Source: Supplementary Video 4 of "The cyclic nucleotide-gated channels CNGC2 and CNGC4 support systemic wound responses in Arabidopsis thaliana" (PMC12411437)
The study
The authors wound a leaf or the root of Arabidopsis thaliana and test, with mutants in the cyclic nucleotide-gated channel (CNGC) family, which of these channels matter for responses elsewhere in the plant. They measure defence gene expression and image calcium.

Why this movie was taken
It shows a cngc19-1 mutant whose main root is crushed with tweezers; other movies show wild type, other mutants and leaf wounding. The plant expresses the calcium sensor GCaMP3 throughout (green, brighter when calcium rises; colour bar from low to high calcium). Plants were grown on gel medium for 2 weeks and imaged whole, rosette and root, with a fluorescence zoom microscope. Single panel; one image every 2 s; printed clock (min:s) 00:00 to 03:58; scale bar 1000 µm. Recordings began 1 min before wounding, but the wounding time on this clock is not stated. Brightness was linearly increased for display. The printed labels are overlays, so a change in their colour is not signal.

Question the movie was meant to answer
In a plant lacking CNGC19, does calcium change in the root and rosette leaves after root wounding, and if so when and where?

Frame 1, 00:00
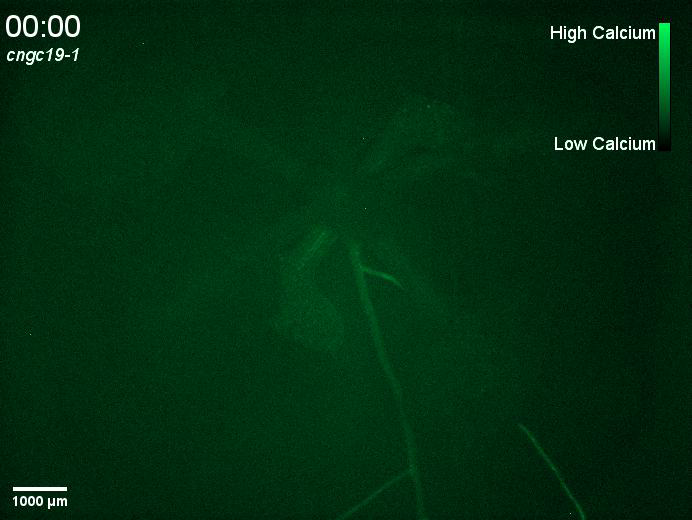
This Arabidopsis seedling holds its cytosolic calcium low while a larger store sits in the cell walls and vacuoles, so opening a channel can turn calcium into a rapid signal. In other work on wild-type plants, crushing cells releases glutamate and disturbs pressure in the vasculature. Glutamate receptor-like channels then help carry a calcium rise through phloem and xylem-associated cells to connected organs, where it promotes jasmonate defence. CNGC19, a plasma-membrane calcium channel reported to be active around leaf veins, contributes to spread after leaf wounding. Here the cngc19-1 mutant lacks it, so the test is whether a crushed main root can still raise calcium in the root and send that rise up into the rosette.

The plant appears to be at rest. GCaMP3 is dim along the main root and its laterals, and the leaves and petioles barely stand out from the background, with no bright vein or advancing front. The short lateral near the root–shoot junction is somewhat brighter, but GCaMP3 brightness also depends on sensor amount and tissue geometry, so this alone does not show higher calcium. No crush is visible, and this is probably the pre-wounding baseline against which later changes must be judged.

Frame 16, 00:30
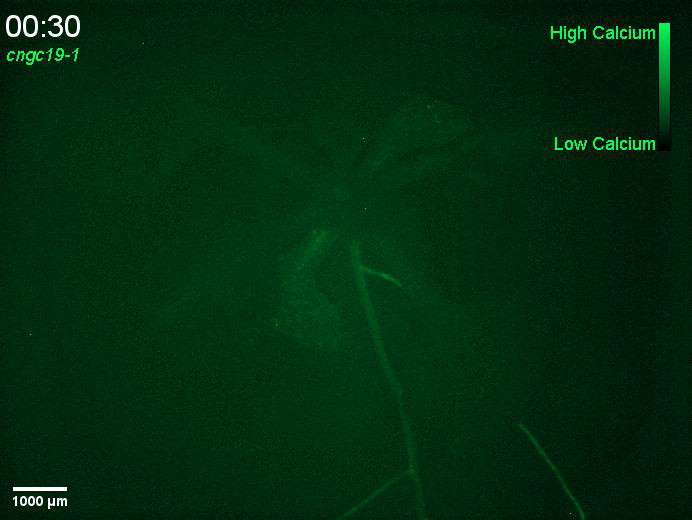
The seedling stays at rest, and its cells hold cytosolic calcium steady. GCaMP3 stays dim in the main root, its laterals and the rosette through these 30 s, with no front moving along the root and no vein lighting up. The petiole of the leaf beside the root–shoot junction and some leaf edges look slightly crisper, but this is no larger than the flicker between neighbouring frames, so I would not call it a calcium rise.

Calcium pumps and exchangers are probably balancing any leak from the wall and vacuole. Losing CNGC19 therefore causes no obvious spontaneous wave here, although small or local changes could be missed at this low signal. No crush is visible in the field. The steady signal supports reading this as the pre-wounding baseline, and it does not yet show whether the mutant can respond. The short lateral was already brighter and has stayed so, which fits a stable tissue difference better than a transient.

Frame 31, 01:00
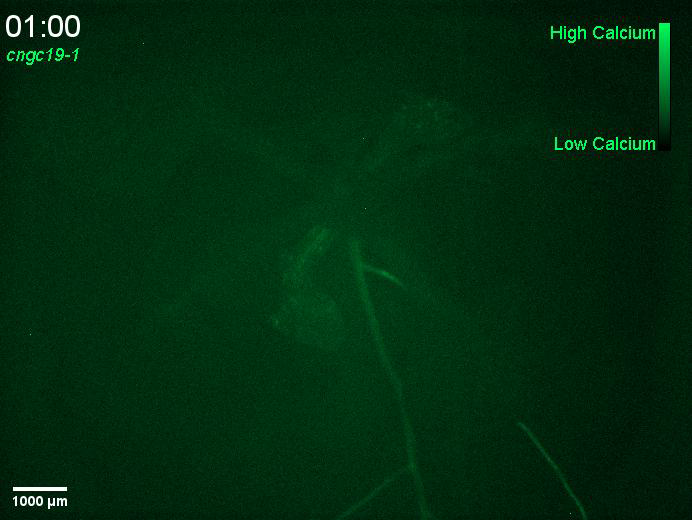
The seedling's calcium is still at rest through this half minute, but the wounding itself is probably just beginning. GCaMP3 stays dim and even along the main root and its laterals. The nearby leaf and its petiole change only in faint speckle that comes and goes, with no vein brightening and no front leaving the root-shoot junction. Without CNGC19, the cells evidently hold resting calcium steady at this resolution, probably because pumps and exchangers match the slow leak inward.

At 01:00 the lowest visible root shifts sideways by about 0.05 mm and the lower laterals shift too, after staying still in every earlier frame. That is what a root gripped just beyond the field would do, so the tweezers are probably closing on it now, although neither tweezers nor crushed tissue is visible. The lack of a calcium rise up to here therefore says nothing yet about the mutant's ability to respond. In wild-type plants, other studies report wound signals crossing between connected organs within seconds to a couple of minutes, so any response that survives here should appear in the coming intervals.

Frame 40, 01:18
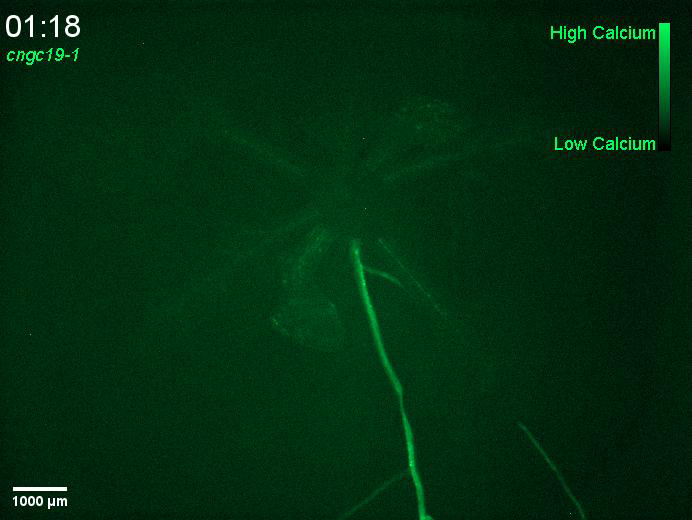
The mutant plant is now responding: a calcium rise travels up the main root and begins to enter the rosette. The lowest visible root is jerked about 0.1 mm aside at 01:02 and GCaMP3 begins to brighten there in the same frame, so the crush probably falls at 01:00-01:02, just below the field. The rise begins near the root-shoot junction by 01:08, and most of the visible main root is bright by 01:12. The leading edge thus covers nearly 5 mm in 6-8 s, about 0.6-0.8 mm/s, while the half-maximum follows at about 0.4 mm/s. From about 01:14, narrow lines along the petioles or midribs of several leaves appear, while the blades stay dim.

Such speed is too fast for simple diffusion between cells and lies within the 0.06-1 mm/s reported for vascular calcium waves [PMC9586480]. Probably pressure changes or wound chemicals moving in the vasculature open channels as they pass, with glutamate receptor-like channels as candidates. The laterals barely change, so the rise favours the main axis. CNGC19 is therefore not essential for root-to-shoot transmission here, but without wild type alongside, a weaker or slower response cannot be excluded.

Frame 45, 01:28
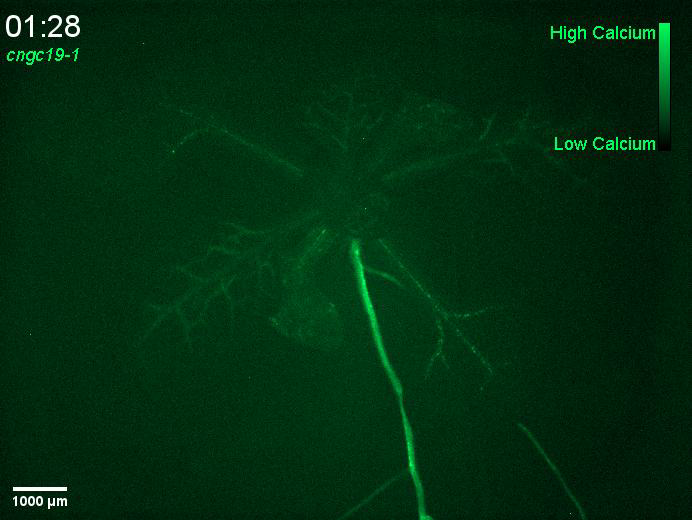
The calcium rise is now moving through the leaf vascular network, from midribs into side veins, so the mutant's signal reaches well into several leaves. GCaMP3 outlines secondary veins in one large leaf by about 01:22. The leaf beside the root extends its lit midrib, then its branches, over 01:22-01:28, while branches in the upper leaves appear mostly from 01:24. Differences between leaves may reflect path length or how directly each connects to the root's vasculature.

Along petiole and midrib beside the root, the front covers about 3 mm in 12 s, roughly 0.25 mm/s and slower than in the root. Probably each vein's cells must reach a threshold as wound chemicals or a pressure change arrive, with phloem and xylem-contact cells opening channels such as GLR3.3 and GLR3.6, the candidates from other work.

The tissue between veins stays dim, so the response has not visibly spread into mesophyll. The main root stands near its peak, with its lowest part just past it, so calcium near the wound stays high for several seconds after the front has moved on. CNGC19 is thus dispensable for vein entry here, though its effect on strength or spread needs wild type.

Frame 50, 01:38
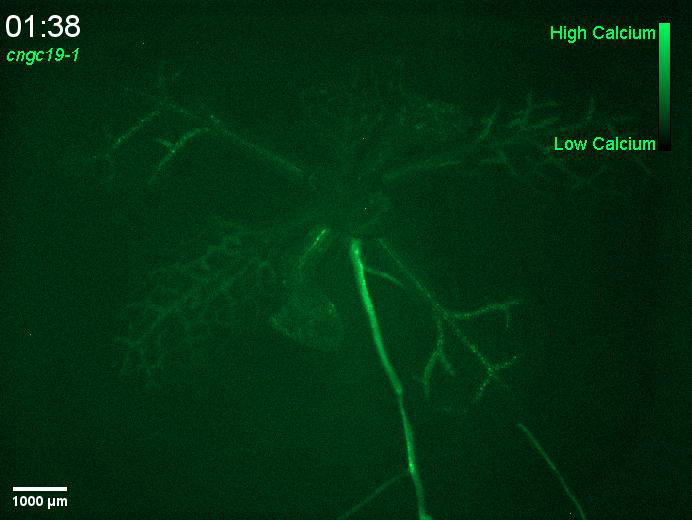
The calcium rise is now filling the finer, outer veins of the mutant's leaves and slowing as it goes. In the leaf beside the root, GCaMP3 extends along both side veins, and the midrib forks near its end by about 01:34. These branches gain roughly 0.3-0.6 mm in 10 s, slower than the earlier midrib front. In the upper leaf opposite, two side veins brighten outward from the midrib. The small leaf beside the junction responds late: only now does a fine bright file start down its petiole, reaching about 0.35 mm.

Thinner veins probably carry less wound-chemical flow or a weaker pressure change, so their cells reach the channel-opening threshold later.

The large leaf opposite the root lights veins farther toward its tip and edge, while its earlier, inner pattern becomes fainter and more diffuse. The upper middle leaf also loses its crisp veins. This probably combines pumps clearing calcium from vein cells with limited spread into neighbouring tissue, though the low signal cannot separate these. The main root starts to recover from the wounded end upward: its lowest visible part has lost about two fifths of its rise, while the part next to the rosette is still near peak. Recovery thus follows the same order as arrival.

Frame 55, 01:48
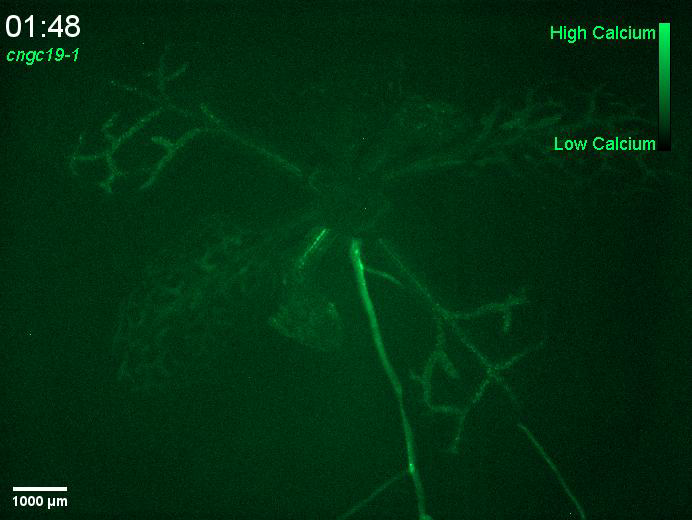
The calcium rise is still spreading through the mutant's outer leaf veins and is now joining neighbouring branches into loops. In the leaf beside the root, GCaMP3 lights a cross-vein as an isolated piece by about 01:40. It connects with the descending side vein and the midrib's branch by about 01:44-01:46, while that branch extends roughly 1 mm toward the margin over the interval. The isolated start suggests the signal reached the cross-vein through cells still too dim to see. In the upper leaf opposite, side veins gain about 0.6 mm and sprout finer lit branches. The spread is not slowing everywhere; it varies between branches. The small leaf's petiole file lengthens by about 0.4 mm and becomes one of the brightest structures in the rosette.

Older lit veins look broader and less crisp, and the large leaf's network breaks up and dims. Probably vein cells are recovering as pumps clear calcium, while nearby cells respond weakly, but most blade tissue stays dim. The main root now recovers quickly: its lower half has lost more than 60% of its rise, and the part next to the rosette less than a third. Root and outer leaf therefore stand at opposite stages of the same response.

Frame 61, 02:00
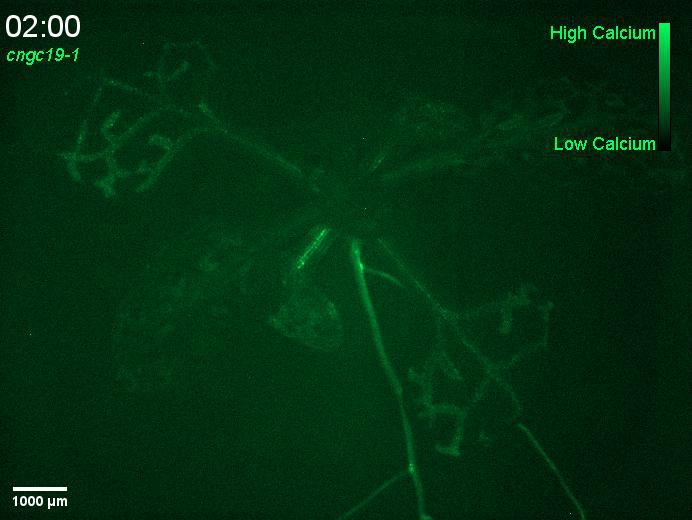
The calcium rise has reached the marginal veins of the mutant's later-responding leaves, while the veins behind it recover. In the leaf beside the root, one branch turns along the margin toward the neighbouring side vein, and the midrib end gains about 0.6 mm, roughly 0.05 mm/s and well below the earlier midrib speed. A separate lit spot appears past the lower branch by about 01:58. In the upper leaf opposite, GCaMP3 lights peripheral arcs that nearly close loops between branches, mostly after 01:54.

Inner side veins fade as these tips light, so this looks like a travelling pulse: channels probably open as the wound signal arrives, then pumps clear calcium. The two early-responding leaves dim to diffuse remnants, with no general blade response.

The small leaf beside the junction behaves differently: its petiole keeps brightening in parallel files, and a short streak emerges in another petiole opposite. Delayed entry or slower clearance in petiole cells could explain this. The main root continues to decline.

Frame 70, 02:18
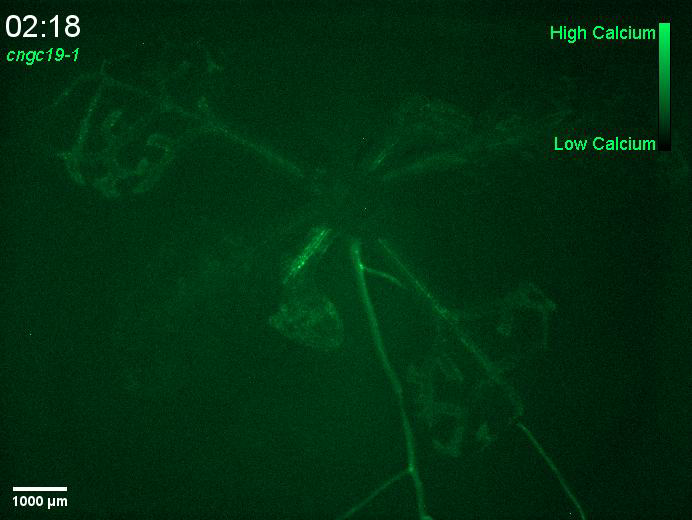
The mutant's leaf-vein pulse is mostly ending, while a slower calcium rise continues in petiole tissue. GCaMP3 veins in both later-responding leaves dim and blur, and the large leaf opposite the root is almost back to background, consistent with pumps and exchangers restoring low cytosolic calcium. Spread has not entirely stopped: a faint new arc runs along the outer margin of the upper leaf opposite, clearest by 02:18.

In the small leaf's petiole, the bright beaded files widen sideways and advance roughly 0.3 mm toward the blade, only about 0.015 mm/s. Its blade has been brightening gradually and now rises clearly, in patches along its edges as well as inside, so here calcium is not confined to a vein pattern. The petiole and inner midrib beside the root also brighten again, mainly after 02:08, becoming broader and speckled. That complicates the single travelling-pulse reading at 02:00. Probably cells around the vascular bundle respond later, by slow cell-to-cell relay or leaking wound chemicals, though re-excited vein cells remain possible. The main root has lost about three quarters of its rise; the point where the short lateral joins it stays brighter than the root around it.

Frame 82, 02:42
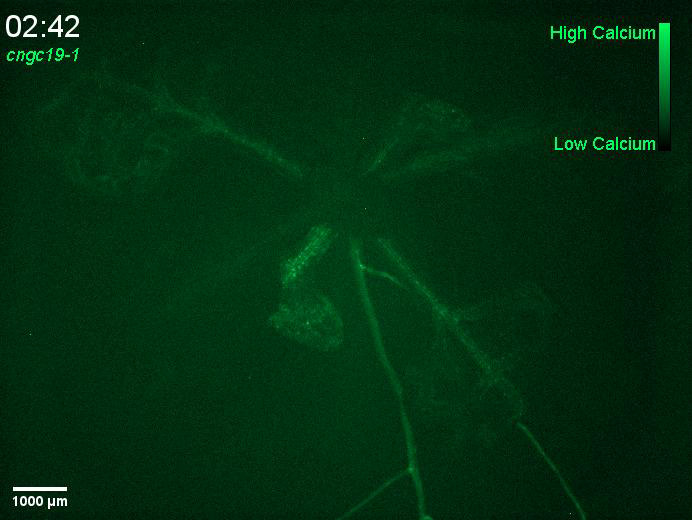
The mutant's calcium response is withdrawing from the outer leaf veins and building again in petioles and inner midribs. In both later-responding leaves, GCaMP3 fades gradually along the peripheral loops until only faint traces remain, with no new vein branches lighting, so pumps and exchangers are probably outpacing calcium entry there. The petiole and inner midrib of each of these leaves become broader, grainier and brighter, including the forks where side veins leave; beside the root the petiole is now about one and a half times as bright above rest as in the first pulse. This supports a second, slower phase in cells around the bundle rather than a leftover of the first.

The small leaf's petiole is further ahead: the sharp central files soften while beaded rows spread sideways across most of its width, from roughly 0.25 to 0.4 mm, and reach the blade base. Each edge moves only about 2 µm/s, the pace of cell-to-cell relay or of wound chemicals leaking from the bundle rather than of flow in it. The small blade brightens to nearly the petiole's average level, a general blade response that the larger leaves do not show. The upper main root keeps fading. This late phase does not require CNGC19 either.

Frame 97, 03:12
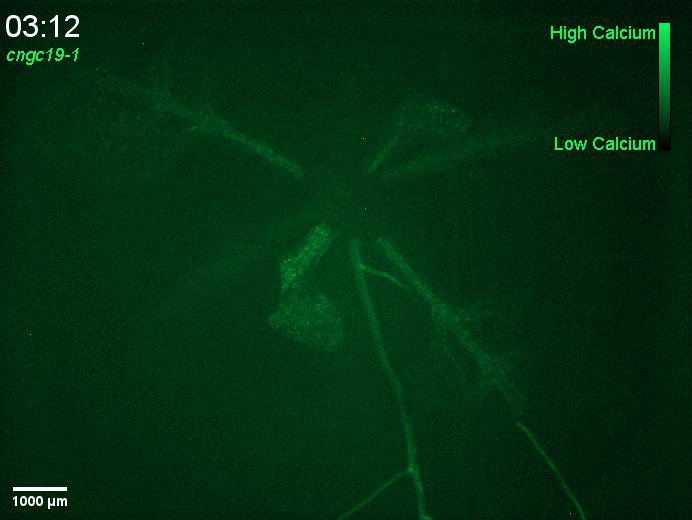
The mutant's fast vein pulse has nearly cleared from the outer leaf, while the slower calcium rise reaches its height along the midribs. In the upper leaf opposite the root, the last GCaMP3 traces of the peripheral loops break up by about 02:56 and are almost gone by 03:12, so pumps and exchangers have probably restored low calcium there. Its petiole and inner midrib instead gain signal until about 03:00-03:12, well above their first-pulse level.

In the leaf beside the root, broad, grainy signal thickens around the midrib forks and along the flanks of the side-vein bases, reaching 0.6-0.7 mm from the midrib but gaining only about 0.1 mm in 30 s, a few µm/s. This is about as slow as the widening in the small petiole. It fits the slow second wave that leaves the veins for surrounding tissue after the fast vascular one in other work [PMC9586480], although re-excited vein cells remain possible.

The small leaf's petiole loses its beaded rows and becomes evenly speckled across its width, and its blade looks more uniform and begins to dim, probably as calcium declines in the first responders while neighbours catch up. The main root changes little and is close to its starting brightness.

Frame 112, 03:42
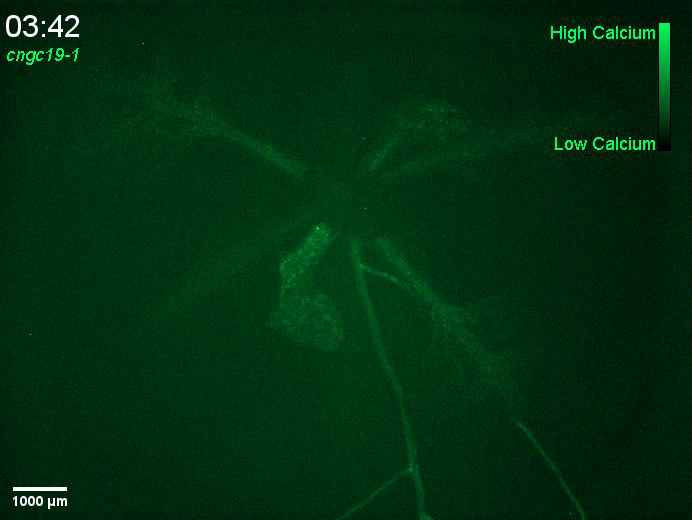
The mutant's slow second phase has stopped gaining ground in the two later-responding leaves and is now winding down there, as calcium removal probably begins to exceed entry. In the leaf beside the root, the outward creep seen at 03:12 does not continue: GCaMP3 fades along the outer midrib and survives mainly around the inner forks as a dim, grainy fringe. The upper leaf opposite also dims where its side veins branch.

Other organs are out of step. The small leaf's petiole holds its signal, with scattered bright points, including one near its base that appears after about 03:20 and is brightest at 03:42, so individual cells probably differ in when they respond or clear calcium. Its blade loses about a quarter of its rise. In the large leaf opposite the root, a faint broad band along the midrib slowly strengthens, and the small oval leaf across the rosette also creeps up. These faint late gains suggest the second phase reaches different leaves at different times.

The main root barely changes, so its decline has nearly levelled off. The "short" lateral probably runs beneath the neighbouring leaf and re-emerges beyond its tip; it shows no rise, in line with its stable brightness before wounding.

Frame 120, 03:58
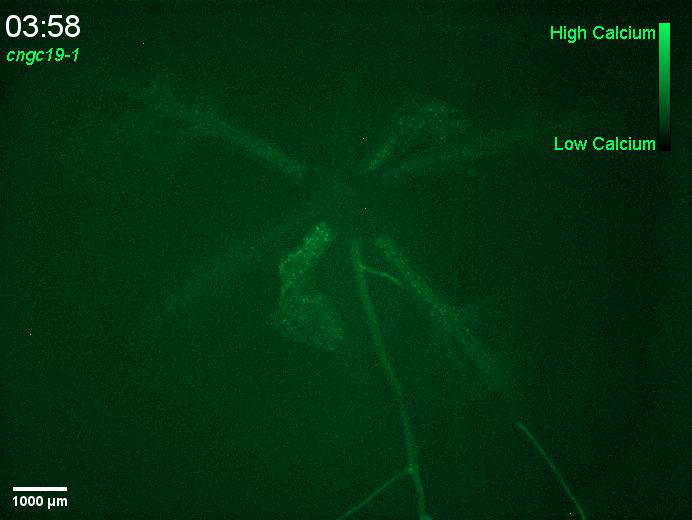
The mutant's calcium response keeps winding down in most places without a second root-to-shoot wave, so removal probably still slightly exceeds entry in the late-responding cells. In the leaf beside the root, the GCaMP3 fringe around the inner midrib forks becomes fainter and smoother, and the upper leaf opposite loses a little more at its branch point. The small leaf's petiole remains brightest and holds steady overall while its blade dims; the sharp point near its base weakens among its neighbours, which fits individual cells recovering at different times. The faint midrib band of the large leaf and the small oval leaf hold or still gain slightly. The main root is nearly steady.

Almost three minutes after the root first brightened, petioles are still clearly above their starting level, whereas the main root keeps only about 5-15% of its rise, most of that near the wounded end. Without CNGC19, this plant still produced a fast root-to-leaf vein pulse and a slower petiole and midrib phase. Other channels, possibly glutamate receptor-like or other CNGCs, must therefore suffice here. Whether CNGC19 adds speed or strength needs wild-type comparison and replicates.

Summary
Arabidopsis keeps cytosolic calcium low, so channels opening in response to wound chemicals or pressure changes in the vasculature can quickly signal damage elsewhere. This cngc19-1 plant stayed at rest until the lowest visible root was jerked aside at 01:00-01:02, implying a crush just below the field. GCaMP3 then brightened up the main root from 01:02 to 01:12, its leading edge moving at about 0.6-0.8 mm/s. Petioles and midribs lit from about 01:14, side veins from about 01:22, and peripheral loops in the later-responding leaves by 01:54-02:00. The root recovered from the wounded end upward, from about 01:30. Tissue between veins mostly stayed dim, except in the small leaf beside the junction, whose blade brightened generally and peaked near 02:42. From about 02:00, outer veins faded while petioles and inner midribs brightened again, exceeding their first-pulse level and widening by only a few µm/s, probably in cells around the bundle. This phase peaked about 03:00-03:12 in the two later-responding leaves, then waned. By 03:58 petioles remained raised, but the root was close to its starting brightness. Pumps and exchangers probably drove recovery, while channels other than CNGC19 supplied the rise.

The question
Yes: without CNGC19, calcium still rises in both root and rosette leaves after root wounding. The main root responds at about 01:02-01:12, petioles and midribs from 01:14, and leaf vein networks from 01:22 to about 02:00, with a later petiole and midrib phase to the end. Frames 00:00 (rest), 01:18, 01:48, 02:42 and 03:58 show this sequence. The movie answers clearly whether, when and where this plant responds; the crush itself is out of view, but the movement of the root times it to within about 2 s. A wild-type plant in the study's companion root-wounding movie lights leaf vein networks from about 01:18, so no large delay is apparent here. Distances to the crush and display brightness differ, so one plant of each cannot show whether CNGC19 affects speed, strength or duration; that needs replicates.

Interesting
1. The leaves respond in two phases: a fast vein pulse, then a slow, stronger widening around petioles and midribs. Other work describes a fast vascular wave followed by a much slower wave leaving the veins, explained by amino acids flowing in the xylem and then diffusing out [PMC9586480]. The two speeds here fit that, though the movie reports neither amino acids nor cell types. Confocal imaging with cell-type-specific GCaMP3 could identify the cells, and glr3.3 glr3.6 plants could test whether both phases share channels.

2. Leaves differ in timing: the upper middle leaf peaks near 01:30, the large leaf and the long upper leaf near 01:40, two others keep extending until about 02:00, and the small leaf responds late, in both petiole and blade. It may be a cotyledon. Leaf age or direct vascular connection to the wounded root could explain this. The differences are clear, the cause is a guess. Numbering leaves by age and tracing dye from the root across many plants would test it.

3. The visible laterals barely brighten while the main root does, although the point where the short lateral joins it stays bright longer than the root around it. The signal may favour the main axis, or their already bright sensor may hide a rise. I am moderately sure. A ratiometric sensor, with crushing of a lateral instead, would separate these.

